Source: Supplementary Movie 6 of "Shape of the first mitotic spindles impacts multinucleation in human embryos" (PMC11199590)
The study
The authors stain donated, frozen-thawed human two-pronuclear zygotes with chemical live dyes, without microinjection, and film DNA and microtubules by confocal microscopy through the first mitosis. They compare spindle form with the nuclei seen at the 2-cell stage.

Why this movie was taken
It is one representative unmanipulated zygote from the set used to describe first mitotic spindles. Single merged panel. SPY505-DNA labels DNA (apparently green) and SPY650-Tubulin labels microtubules (apparently magenta); the colour assignment is inferred, not printed. The tubulin dye also shows the sperm tail, a thin curved line. Cytoplasmic granules take up both dyes and appear as bright blobs; they are not spindle parts. Views are 3D renderings of stacks (60 planes, 1.25 µm apart). The methods give one stack every 10–20 min; the exact interval here is not stated. About 30 frames; no clock or scale bar is visible in the frames checked.

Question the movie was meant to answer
What form do the spindle and its poles take during the first mitosis, does it change over time, and how do the sperm tail, chromosomes and later nuclei behave?

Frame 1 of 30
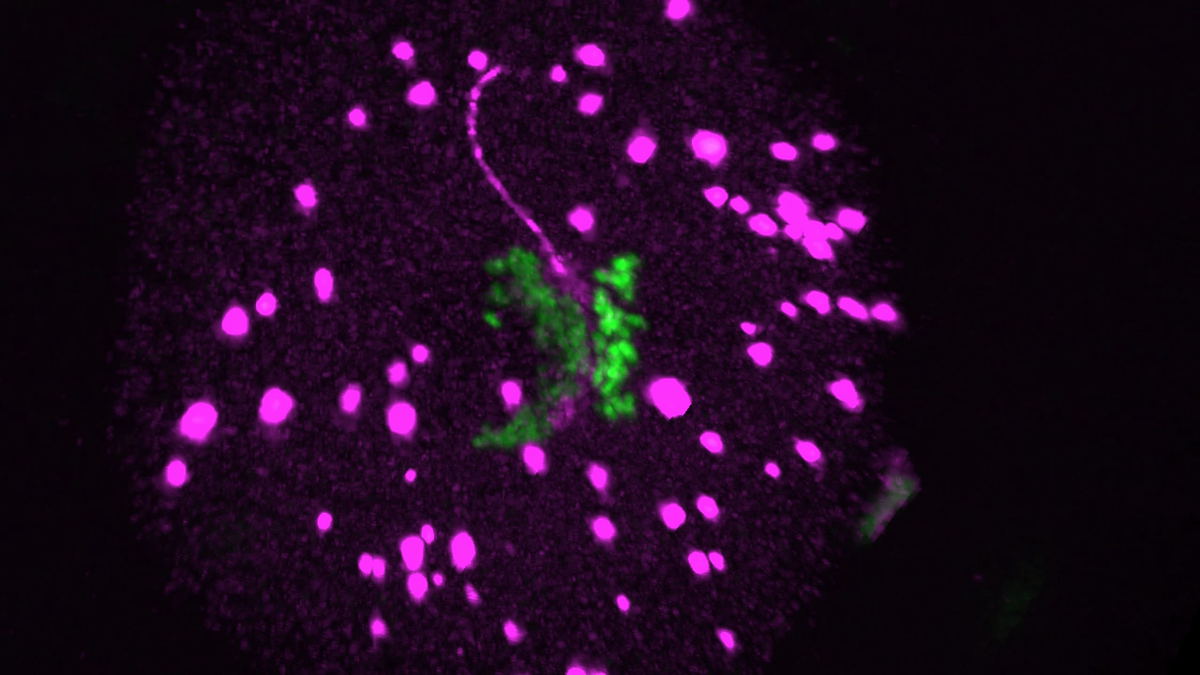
This is a human zygote entering its first mitosis, when the egg and sperm genomes, until now kept in separate pronuclei, must be captured by microtubules and shared between two cells. In human fertilization the sperm normally brings the centrioles, which duplicate and, from other work, cluster near where the pronuclei meet, although centrosomes in human zygotes may organise microtubules only weakly. After the envelopes break down, microtubules capture the chromosomes and build a spindle. The live dyes let this movie test how well its poles form, whether they change, and whether the resulting nuclei reflect that.

The zygote is probably at or just after pronuclear envelope breakdown. SPY505-DNA shows condensed, clumpy chromatin in two facing groups, one a compact band and the other a wider, bowed sheet, most likely the two parental sets, though the dye cannot say which is which. Tubulin signal is faint in the gap between them and slightly stronger at its two ends, so spindle assembly appears to be starting at the interface, with no clear bipolar spindle yet. The sperm tail runs to one end of this gap, where its centrioles probably lie. Anaphase could also give two masses, but the uneven groups and sparse microtubules argue against it.

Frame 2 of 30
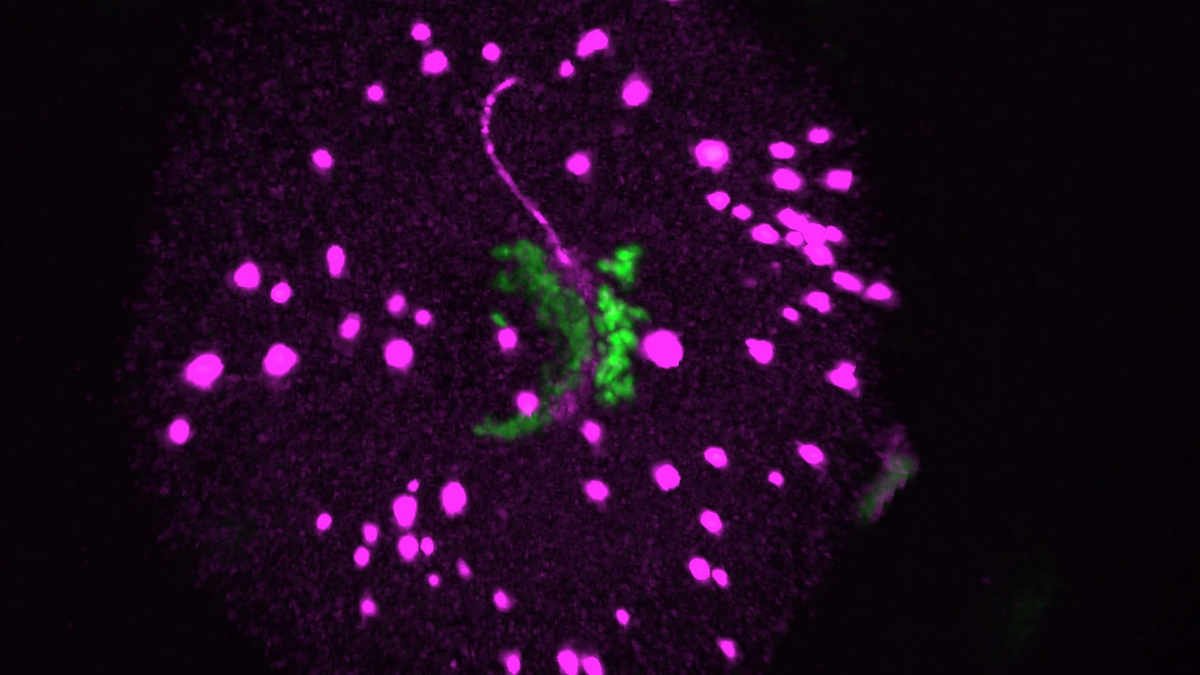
The two chromosome groups have not visibly moved toward each other and the spindle has not advanced. Near and far granules shift by different amounts while keeping their arrangement, which fits a turned 3D view (or a rolling zygote) better than cytoplasmic flow, so the slightly shorter compact group is not evidence of contraction.

The new angle shows the wider group more clearly as a curved sheet with its hollow side facing away from its partner. That shape probably preserves the curve of a recently dissolved pronucleus, its chromosomes collected on the side facing the other pronucleus; such clustering is known in human and bovine zygotes. A small piece of SPY505-DNA signal stays apart on the hollow side in both frames, perhaps a chromosome not yet gathered.

Tubulin still lies between the groups, mostly at the two ends of the gap, with the sperm tail reaching one end. This supports early assembly rather than anaphase, still without well-formed poles.

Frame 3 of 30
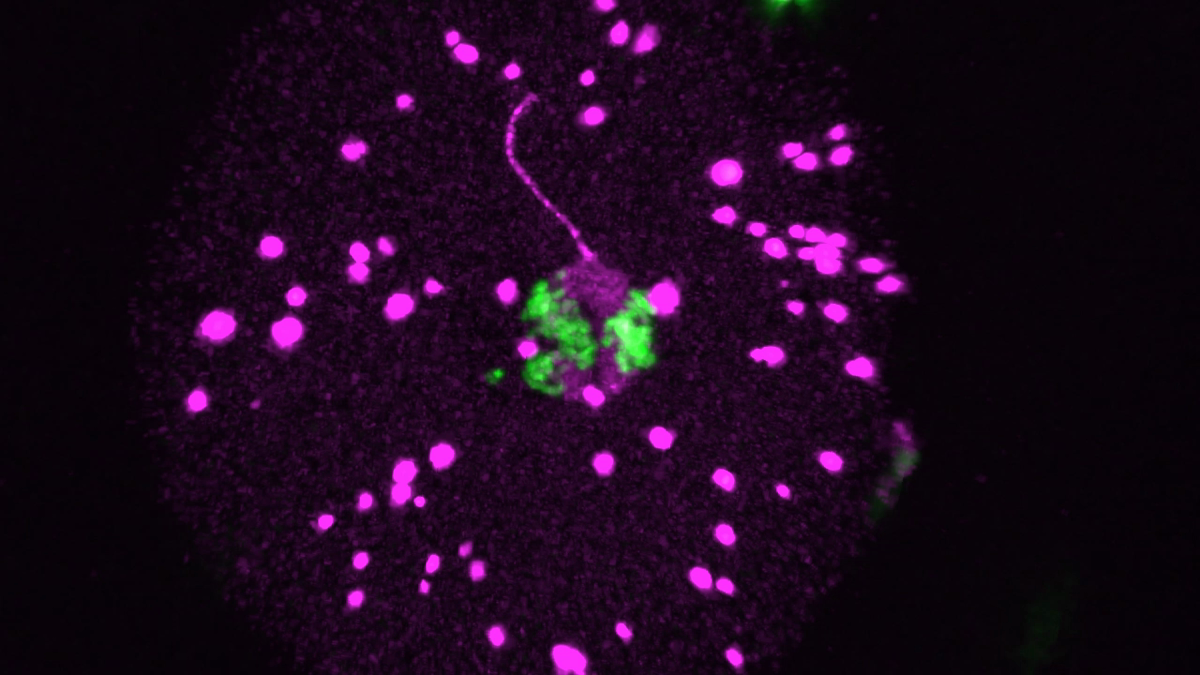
The zygote is now building a spindle around both chromosome groups. Tubulin has gone from a faint film to a broad, dense mass at the end of the gap where the sperm tail meets it, with a weaker mass at the other end. This suggests a spindle axis running along the gap, with one parental set probably still on each side. The tail-end mass is wide and blunt rather than a focused point, and the asymmetry fits a stronger microtubule source near the sperm centrioles, although chromosome-driven assembly could also contribute.

Both chromosome groups have become much shorter along the gap, and the wider sheet has drawn in its long arms. The granule field shows no comparable shrinkage, so this is mostly real gathering, probably microtubule capture and transport, even though the view has shifted. A cleft still separates the groups. A small DNA fragment lies outside the gathered mass, beside the end where one long arm has been drawn in. It may be the piece seen earlier, but that piece lay farther along the hollow, so a chromosome left behind by the arm is equally possible.

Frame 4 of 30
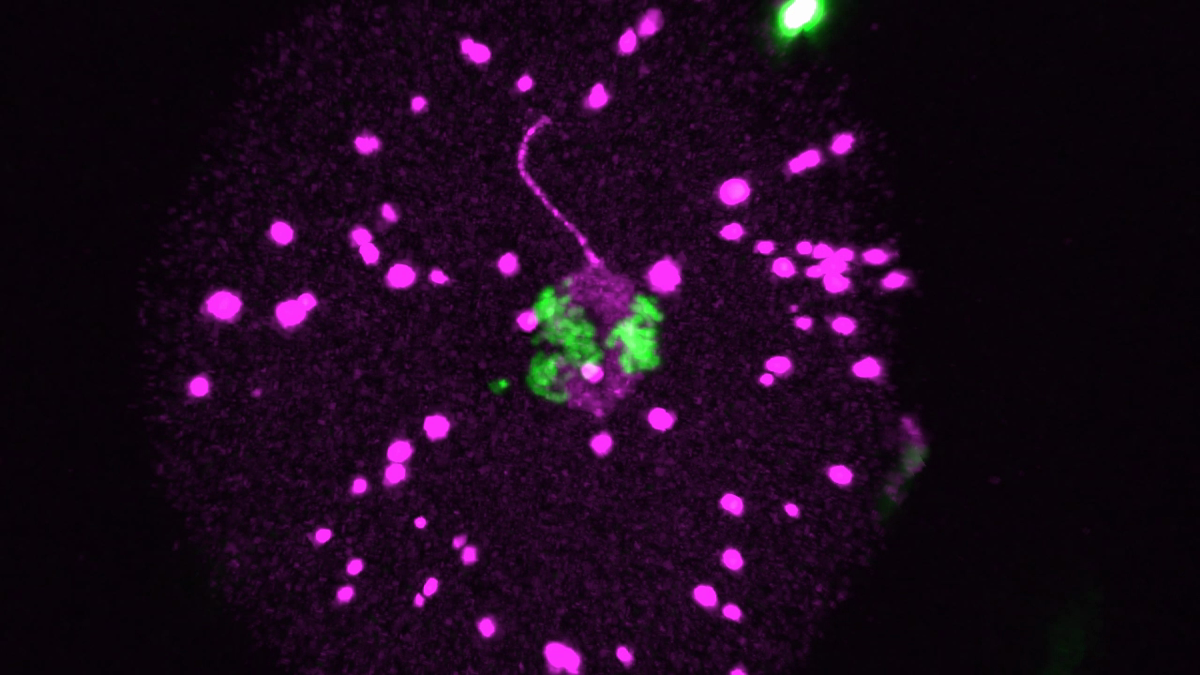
The spindle has not visibly advanced. Both chromosome groups keep almost the same folds and outlines, while granules at different depths slide past one another, one now lying in front of the DNA. As between frames 1 and 2, this fits a turned 3D view, possibly of the same stack, so it says little about how fast assembly is going.

The new angle exposes more of the microtubule mass away from the sperm tail. It is sparser and narrows unevenly toward its outer end, with a few brighter spots, whereas the tail-end mass remains broad and blunt. The forming spindle therefore has two unequal ends, and neither is yet a sharply focused pole. The sperm tail still meets the denser end, so its attachment there is unlikely to be a chance overlap in one view.

The cleft between the probable parental sets persists, with tubulin reaching partway into it. The small DNA fragment also remains well outside the spindle, which supports its being truly separate rather than hidden in line with the main mass.

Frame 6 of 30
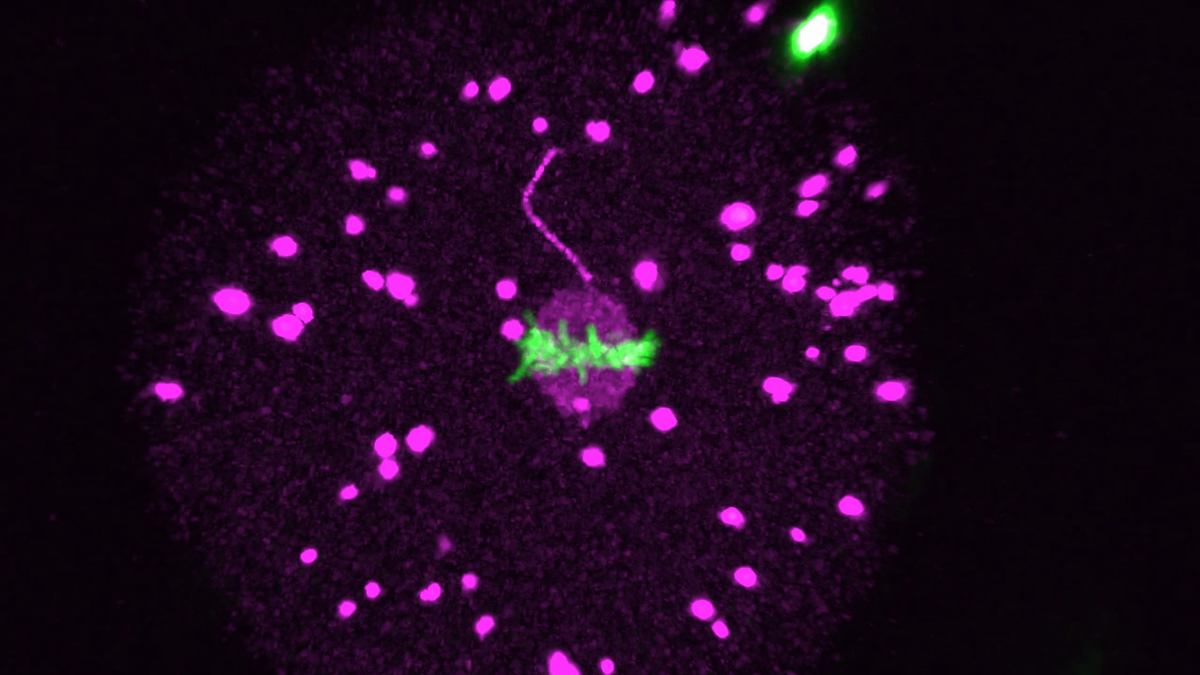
The zygote now has a bipolar spindle and has brought both chromosome groups to its equator. The cleft closes first as the groups form one loose, two-lobed band across the axis; the band then tightens into a metaphase-like plate. Kinetochore microtubules and motors probably drive this congression, while arms still pointing poleward suggest alignment is incomplete or reflect polar ejection forces on the arms. Parental sets may still lie side by side, but this dye cannot show mixing.

Tubulin now fills two similar half-spindles, so the earlier imbalance has largely evened out. The spindle is a short barrel with broad, rounded ends and no visible asters, consistent with weak centrosomal focusing. The sperm tail still ends beside one pole, now with a slight gap. The plate is wider than the barrel, leaving its outermost chromosomes at or beyond the microtubule edge.

The separate DNA fragment is no longer visible; it may have joined the plate, where an arm projects on that side, so my suggestion that it escaped capture is weakened.

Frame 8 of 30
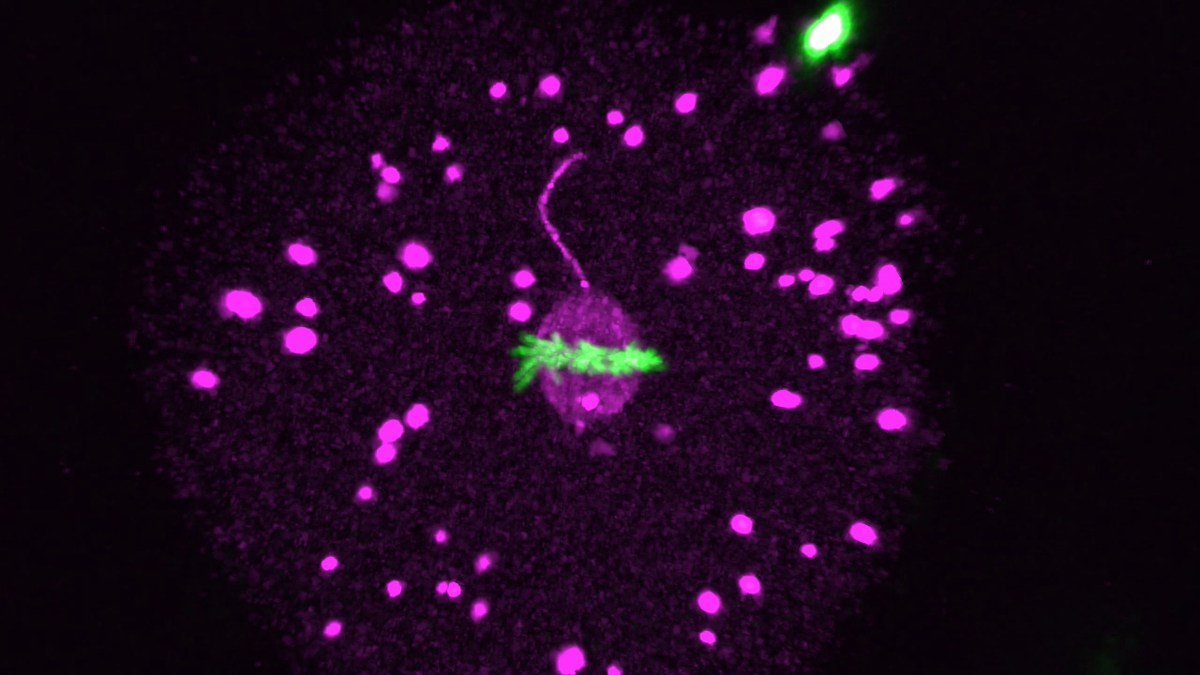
The zygote is holding a metaphase-like spindle and still refining chromosome alignment rather than starting to separate its chromosomes. The plate stays single, but the arms projecting poleward from its middle shorten progressively, leaving a flatter band. This supports incomplete congression as at least part of the explanation for those arms, although granules shifting by depth show that the view is also turning. One edge of the plate remains splayed beyond the microtubule barrel, so chromosomes there may be less tightly aligned; SPY505-DNA cannot show whether their kinetochores are properly attached. The spindle assembly checkpoint may be delaying anaphase, but nothing here reports it, and in mouse embryos it restrains anaphase only inefficiently (PMC10965688).

The spindle keeps nearly the same length and width, with tubulin slightly clearer in both halves. Its ends stay broadly rounded, with no pole focusing and no visible asters, so the blunt form persists after the plate has formed. The sperm tail now almost touches the same pole, suggesting that the earlier gap was largely a viewing-angle effect rather than detachment.

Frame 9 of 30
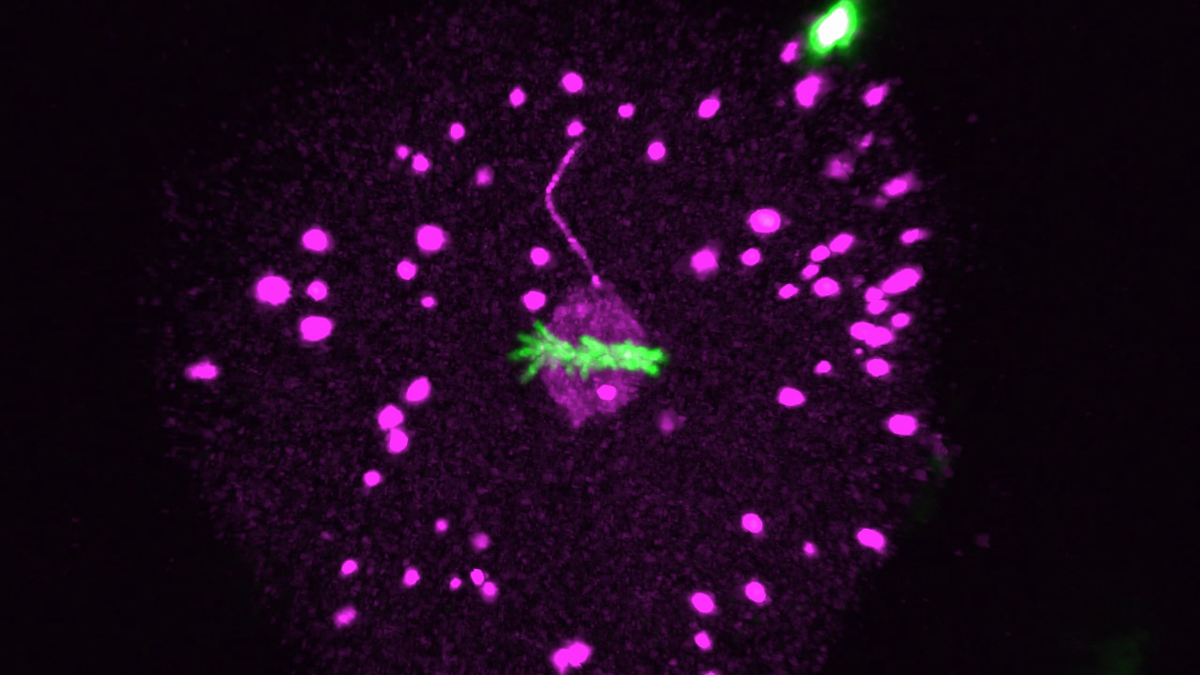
The zygote remains in metaphase: the chromosomes still form one plate with no parallel split, so sister chromatids have not visibly begun to separate. The plate's loose edge still reaches past the microtubule barrel, and its arms now fan toward both poles. Chromosomes there are probably less constrained by spindle microtubules, although a turned view, indicated by the granules' depth-dependent shifts, could also expose more of the arms. The spindle assembly checkpoint may still be holding anaphase, but the DNA dye cannot show attachment errors.

The spindle keeps its length, but its outline is less evenly rounded. The half beside the sperm tail narrows slightly toward the tail's tip, and the opposite half has a small off-centre point. This could be the start of pole focusing, but the change is small enough to come from the new angle, and no asters are visible. The tail now touches its pole, strengthening the case for a lasting association with that end, probably through the sperm-derived centrioles.

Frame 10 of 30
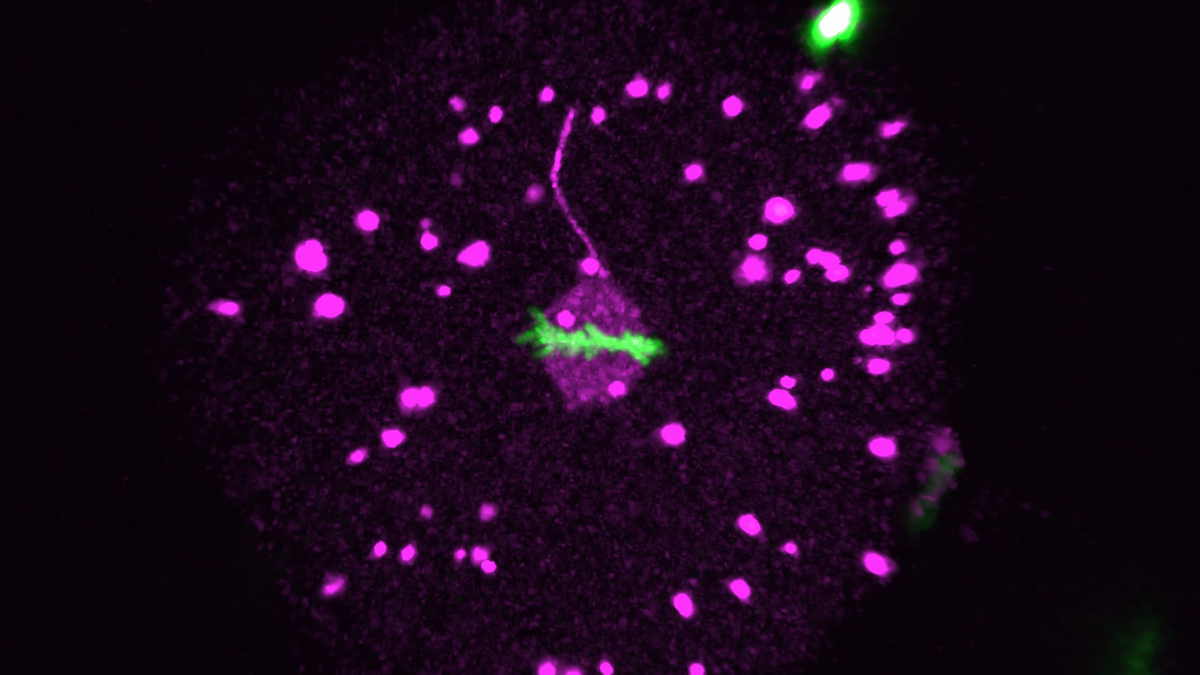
The zygote is still in metaphase and has tightened its plate: the poleward arms along the middle are shorter and the chromosome band is thinner, with no parallel split that would mark anaphase. Alignment is probably still improving, although a changed view could contribute. The splayed edge remains beyond the microtubule barrel, so chromosomes there are still the least compact part of the plate.

The spindle's two ends now look more different. The half beside the sperm tail keeps its taper toward the tail's tip, which makes mild focusing there more plausible. The opposite end is broad and oblique, and its earlier point now looks like one corner of that blunt end, weakening my suggestion that it was starting to focus. Neither end shows an aster.

The sperm tail stays at the same pole while its bend relaxes into a smoother curve, consistent with anchoring near that end and a flexible free shaft, though a granule overlaps the contact. Granules around the spindle are also rearranged, so cytoplasmic movement may accompany any turn of the view.

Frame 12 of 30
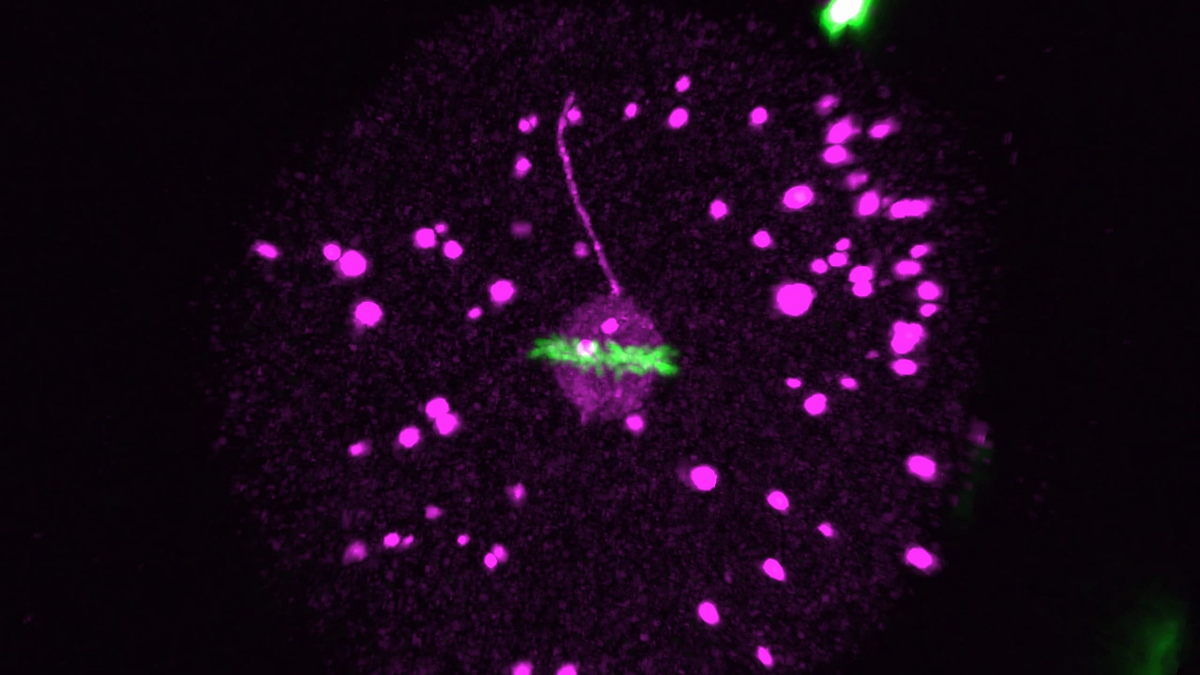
The zygote is still in metaphase. Its chromosomes stay in one band across the spindle equator, without two separating sets, and the spindle keeps about the same length, so there is no sign of anaphase elongation. The plate first looks thinner, then slightly broader, with arms frayed at both edges. This is most likely a mix of chromosome movement and a turning view, since granules in front of the spindle slide across it.

The half-spindle beside the sperm tail has lost its taper and is domed again, which weakens my suggestion of mild pole focusing there. The opposite end is also rounder, but keeps a small off-centre tubulin point across these frames, perhaps a minor microtubule bundle. Neither end has a visible aster.

The overlapping granule has moved off the tail's contact, showing the tip meeting the spindle end directly while the shaft straightens further. This supports lasting attachment at that pole, although the centrioles themselves are unlabelled.

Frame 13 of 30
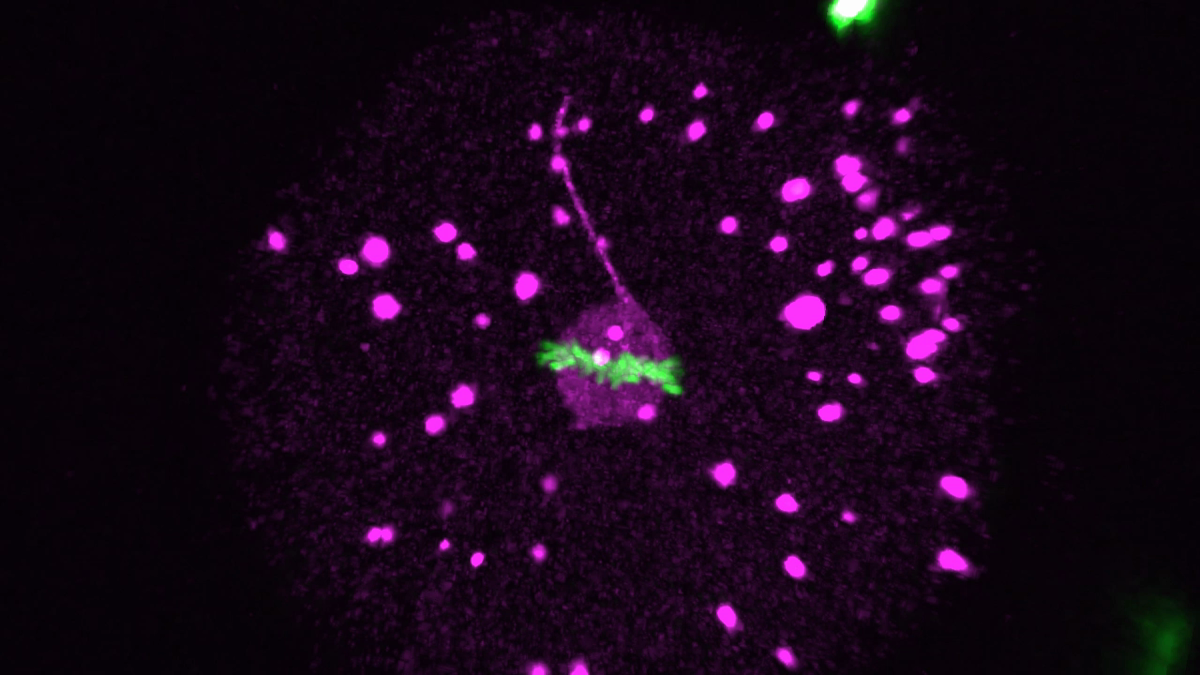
The zygote is still in metaphase: its chromosomes remain in one plate across an unelongated spindle, with no parallel split to suggest that sister chromatids are separating. The plate has become more ragged and slightly tilted, with short arms projecting toward both poles and its ends still beyond the microtubules. Chromosomes may be shifting along the spindle axis, but the granules have moved by differing amounts, so a turned view could also expose more of the arms.

Tubulin beside the sperm tail again narrows toward the tail tip, with one flank running almost straight from the plate to the contact. Because this taper has appeared, rounded off and returned, it is better read as an irregular end seen from different angles, or a fluctuating one, than as steady pole focusing. The opposite end is broad and flattened, with its off-centre point now at one corner. Neither end has a visible aster. The tail stays joined to the same pole, so its association outlasts these shape changes.

